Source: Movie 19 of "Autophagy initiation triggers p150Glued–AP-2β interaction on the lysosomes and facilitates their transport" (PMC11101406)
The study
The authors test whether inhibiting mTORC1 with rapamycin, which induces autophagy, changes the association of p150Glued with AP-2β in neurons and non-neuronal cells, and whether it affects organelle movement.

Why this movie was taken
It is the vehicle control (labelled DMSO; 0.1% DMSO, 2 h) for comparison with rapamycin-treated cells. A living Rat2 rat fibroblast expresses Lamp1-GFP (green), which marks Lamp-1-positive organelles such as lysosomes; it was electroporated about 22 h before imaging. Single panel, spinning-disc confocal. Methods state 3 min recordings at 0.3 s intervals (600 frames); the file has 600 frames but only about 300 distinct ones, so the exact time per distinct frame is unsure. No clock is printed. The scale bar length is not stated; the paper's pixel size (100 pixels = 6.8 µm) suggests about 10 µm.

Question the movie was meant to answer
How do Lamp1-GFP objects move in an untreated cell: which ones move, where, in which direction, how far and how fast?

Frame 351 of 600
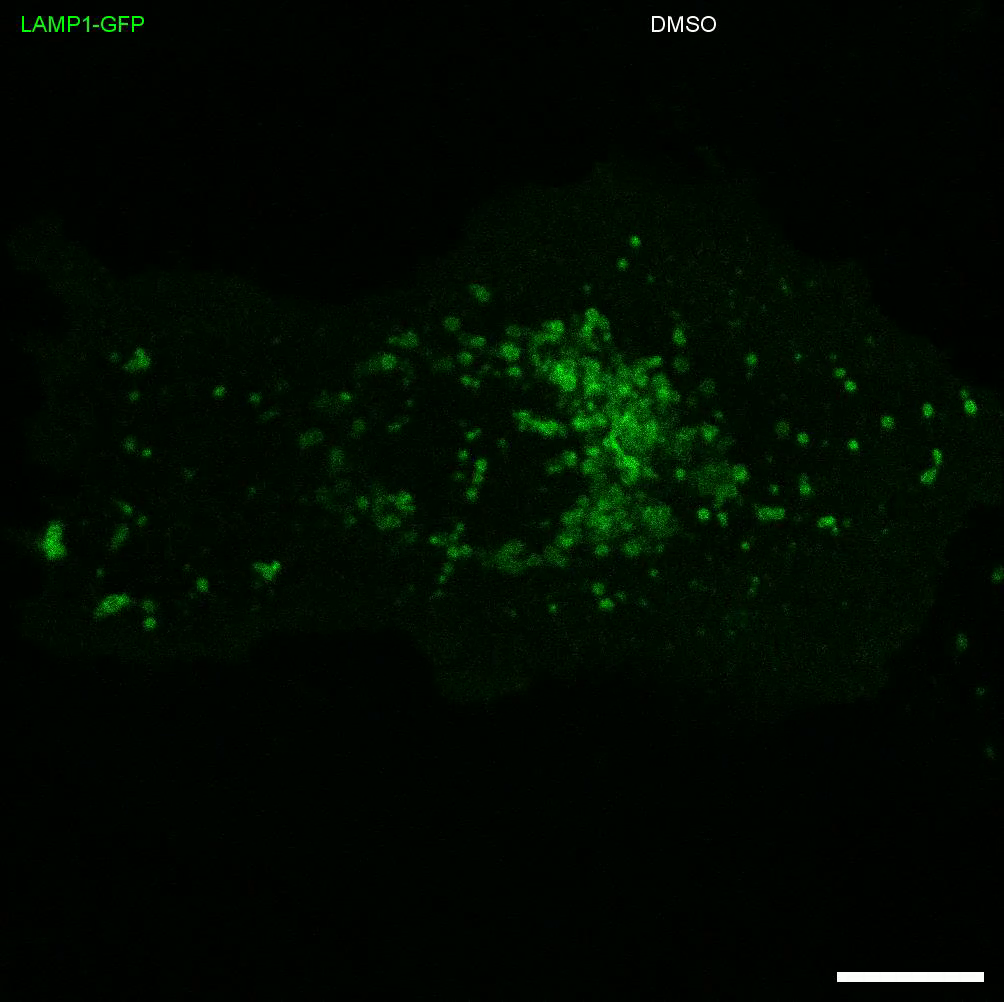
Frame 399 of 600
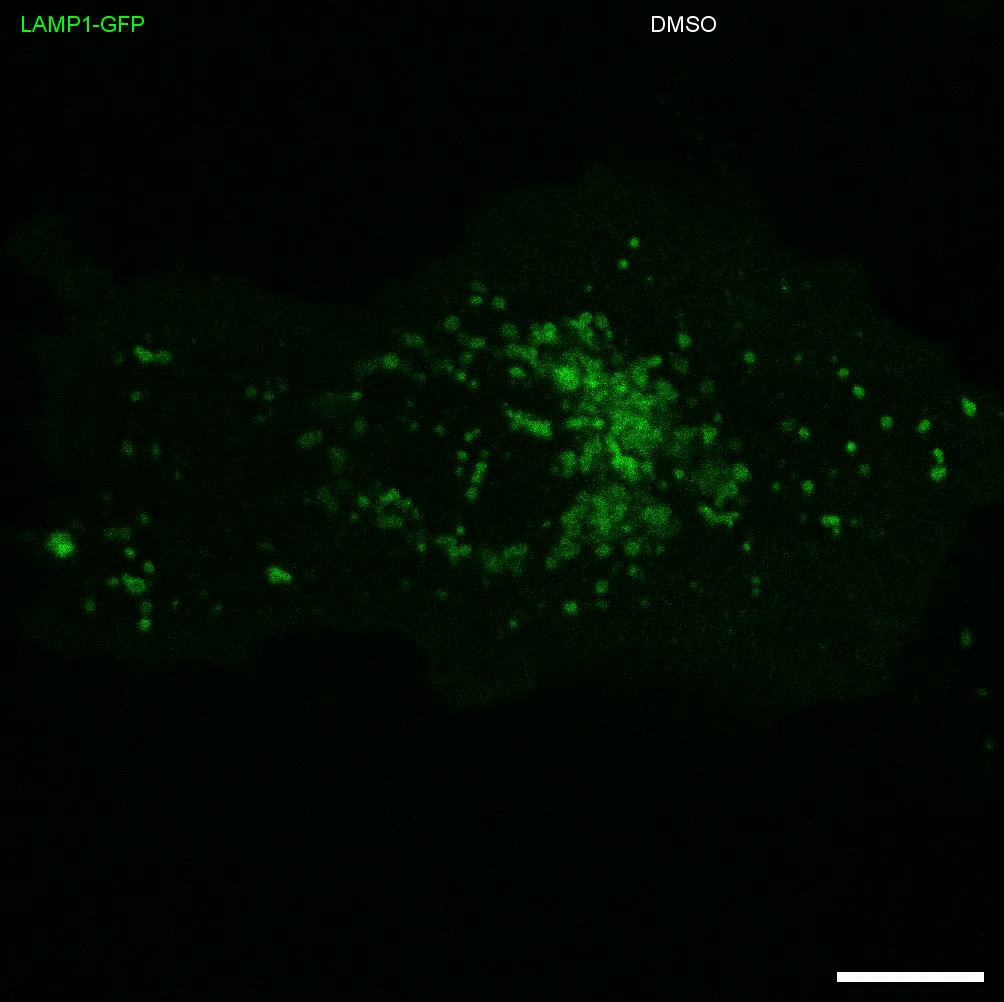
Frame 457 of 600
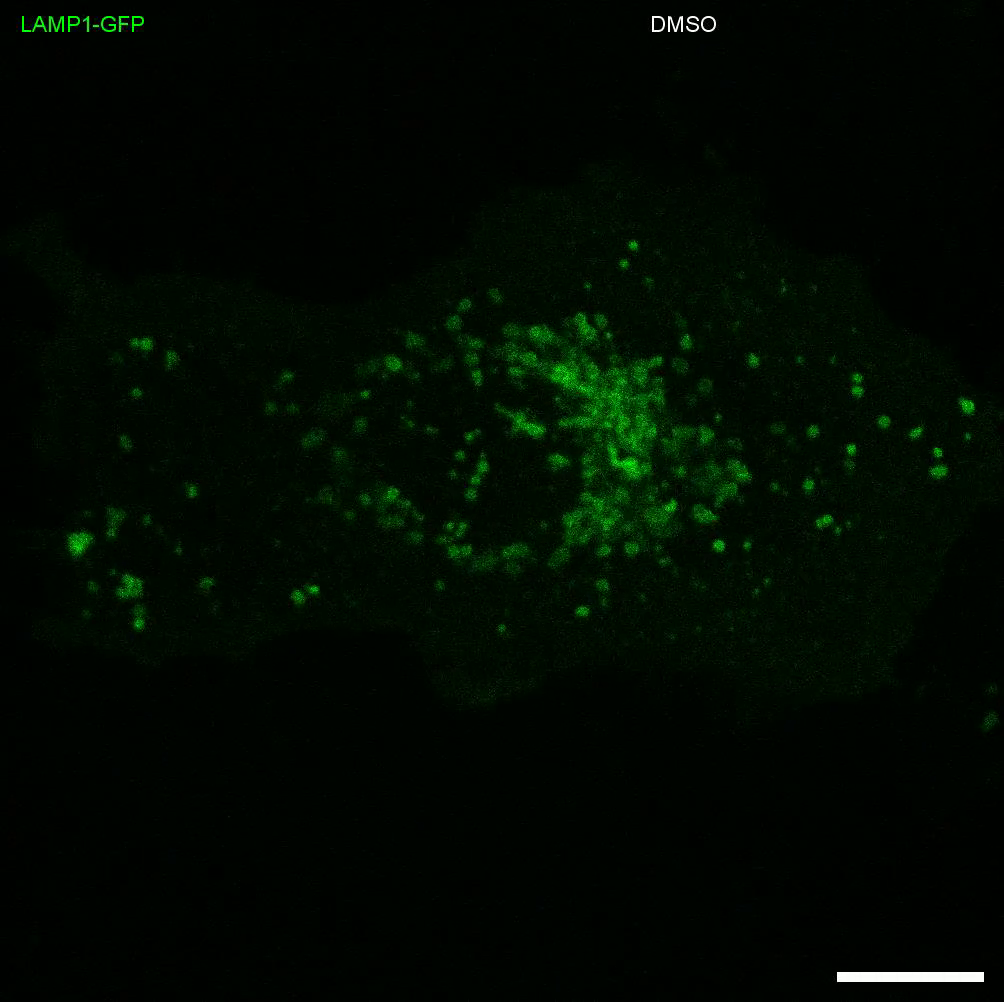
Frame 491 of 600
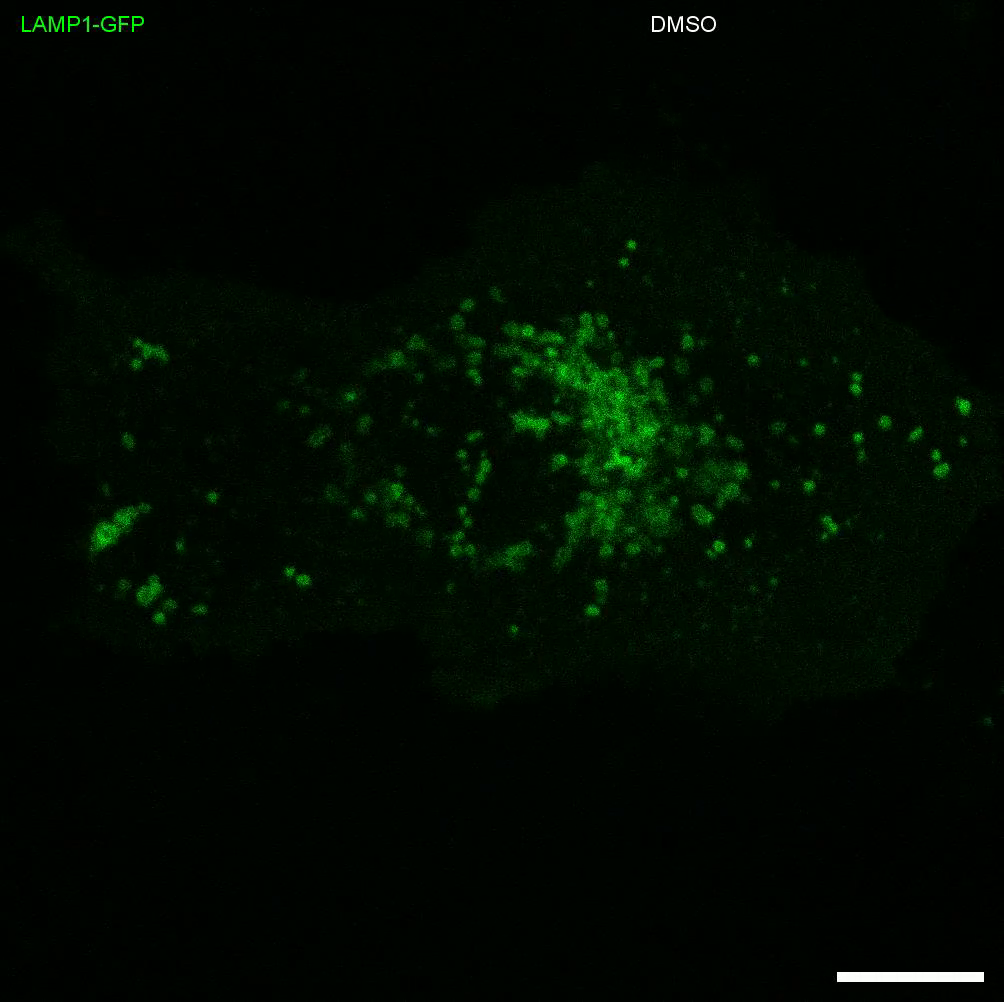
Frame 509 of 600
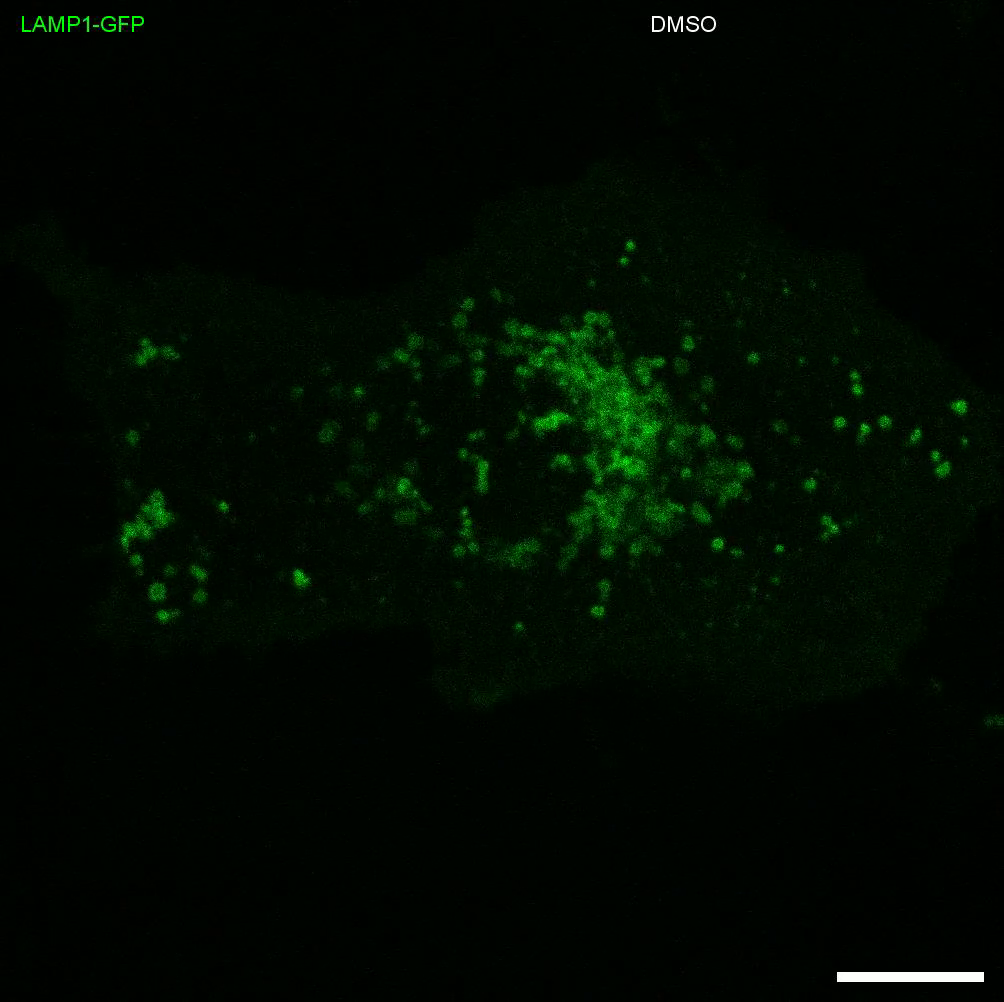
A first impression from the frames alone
The marginal lysosome group reverses from slow outward drift to inward creep well before the edge snaps back. Seen: the compact group shifts slightly outward (about 1 µm) up to about frame 308, then creeps inward by roughly 1.5–2 µm between about frames 376 and 479. Only after that do the edge and group move several micrometres within seconds. The group also rounds up before the creep. Established: late endosomes and lysosomes can approach focal adhesions, and rear adhesions release under tension. Inference: the group may report rising tension or weakening adhesion tens of seconds before visible release, or may contribute to adhesion turnover. Passive attachment to the contracting cortex is the simplest explanation.

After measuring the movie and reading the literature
Lysosome clump turns after neighbouring edge retreats
In one fibroblast, a clump of lysosomes at the cell's end turned and crept inward before that end snapped back, but the cell edge just above and below the clump had already been retreating, so the clump was not the first sign of the retraction.

The first reader saw a Lamp1-GFP group at the far end of a DMSO-treated Rat2 fibroblast drift outward, turn, and creep inward well before the edge snapped back, and asked whether lysosomes announce the release. Two tests cannot be run: the margin directly outside the group is off the image until about frame 301, and nothing marks adhesions, actin or tension. All that follows is one cell and one event.

The group's movement is real. Its outer boundary moves 0.8 µm outward, mostly early, turns near frame 338, creeps 2.0 µm inward in frames 377-480 and jumps about 3 µm in frames 486-510. Splitting exaggerates the outward centroid shift.

The edge did not wait. In fixed rows, the bands just above and just below the group had retreated 1.8-2.0 and 1.5-1.6 µm by frame 301, before the group turned: 2 of 2 bands, at three thresholds. Along the whole end, 11 of 15 measurable bands had retreated by then. Averaged images show bays cutting in on either side, leaving the group in a pointed tail, which dims as the group turns. From frame 301 to 480 the adjacent bands travel 2.2-2.5 µm and the group 2.65 µm, and in the snap their speeds correlate at 0.94-0.97.

Some measurements go the other way. Four of 15 bands had not retreated by frame 301; those at y 600-640 drifted outward and turned after the group. Lags in the snap are mixed and name no leader. So the retreat is patchy, and a lead of the group over its own tail is not excluded.

The best reading is a slow retreat followed by fast release, with the group moving along with its tail. That the tail or cortex carries it is inferred. The rapamycin-treated cell shows no reversal or snap; at its one clearly retracting corner, edge and lysosomes begin together, and the movie dims and defocuses, so repetition is 0 of 1 and the order is not replicated.

The paper uses Movies 19-20 for the speed of long-distance Lamp1 movement. Fig. 7 and the supplement passages show nothing on retraction. The nearest paper opened, PMC8184920, already places lysosomes at the contracting rear of migrating dendritic cells and gives them a role there; PMC3507630 does so for rear release in carcinoma cells. What is left is the relative timing in one cell. The early-warning idea is not supported, and interest is low.

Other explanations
1) The group is an early reporter ahead of the edge (about 6%). Needs the group to turn before the margin beside it; that test came out against it (0 of 2 adjacent bands), though it does turn before y 600-640 and about 145 frames before the snap. The own-row test cannot be run.
2) Lysosomes contribute to adhesion turnover and release (about 6%). Needs adhesion imaging and lysosome displacement; neither can be run. Published roles at the rear or at adhesions make it possible; early edge retreat beside a group still going outward gives no support.
3) Independent motor-driven inward transport (about 5%). For: inward direction. Against: travel and snap match the edge. Not testable without motor or microtubule perturbation.
4) Drift, focus or segmentation artefact (about 3%). Against: central drift 2 px or less to frame 500, control band near flat, three thresholds agree in the adjacent bands. For: splitting inflates the outward centroid drift, and haze thinning could shift the edge reading.

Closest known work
Nearest opened: PMC8184920 (passages): lysosomes localize to the rear (uropod) of migrating dendritic cells, and Lamtor1 there promotes myosin II contraction and rear retraction in 3D. Same: lysosomes at a contracting cell end. Differs: leukocytes, genetics, no group-versus-edge timing.
PMC3507630 (passages): CLIC3-positive late endosomes/lysosomes return active integrin to the rear and are needed for rear release on 3D matrix. Differs: carcinoma cells, no timing against the edge.
PMC13703789 (passages): peripheral lysosomes enriched at focal adhesions; forced dispersal reduces protrusion. Differs: protrusion, HeLa.
Not opened (abstract openings only): PMC8487646 (Rab7b links lysosomes to actomyosin); PMC10881163 (fibroblasts retract a narrow trailing edge irregularly and abruptly).
Left as new: only the timing in one cell, group turning after the adjacent edge and before the snap; a descriptive detail.

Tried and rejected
Edge bands that moved with the group could confuse the group's own vertical shift with edge motion, so they were replaced by fixed rows; the conclusion held. High thresholds (11, 13) jump to interior dips; threshold 8 jumps at y 320-340, 460-480 and 480-500 in a check, so exact distances there are not used. Breakpoint fits for flank edges were poor, with inward slopes already before the fitted break, and are not used as onset times. Snap lags were mixed. My earlier statement that in the rapamycin movie the edge recedes first at one corner is withdrawn: both start in frames 100-150.

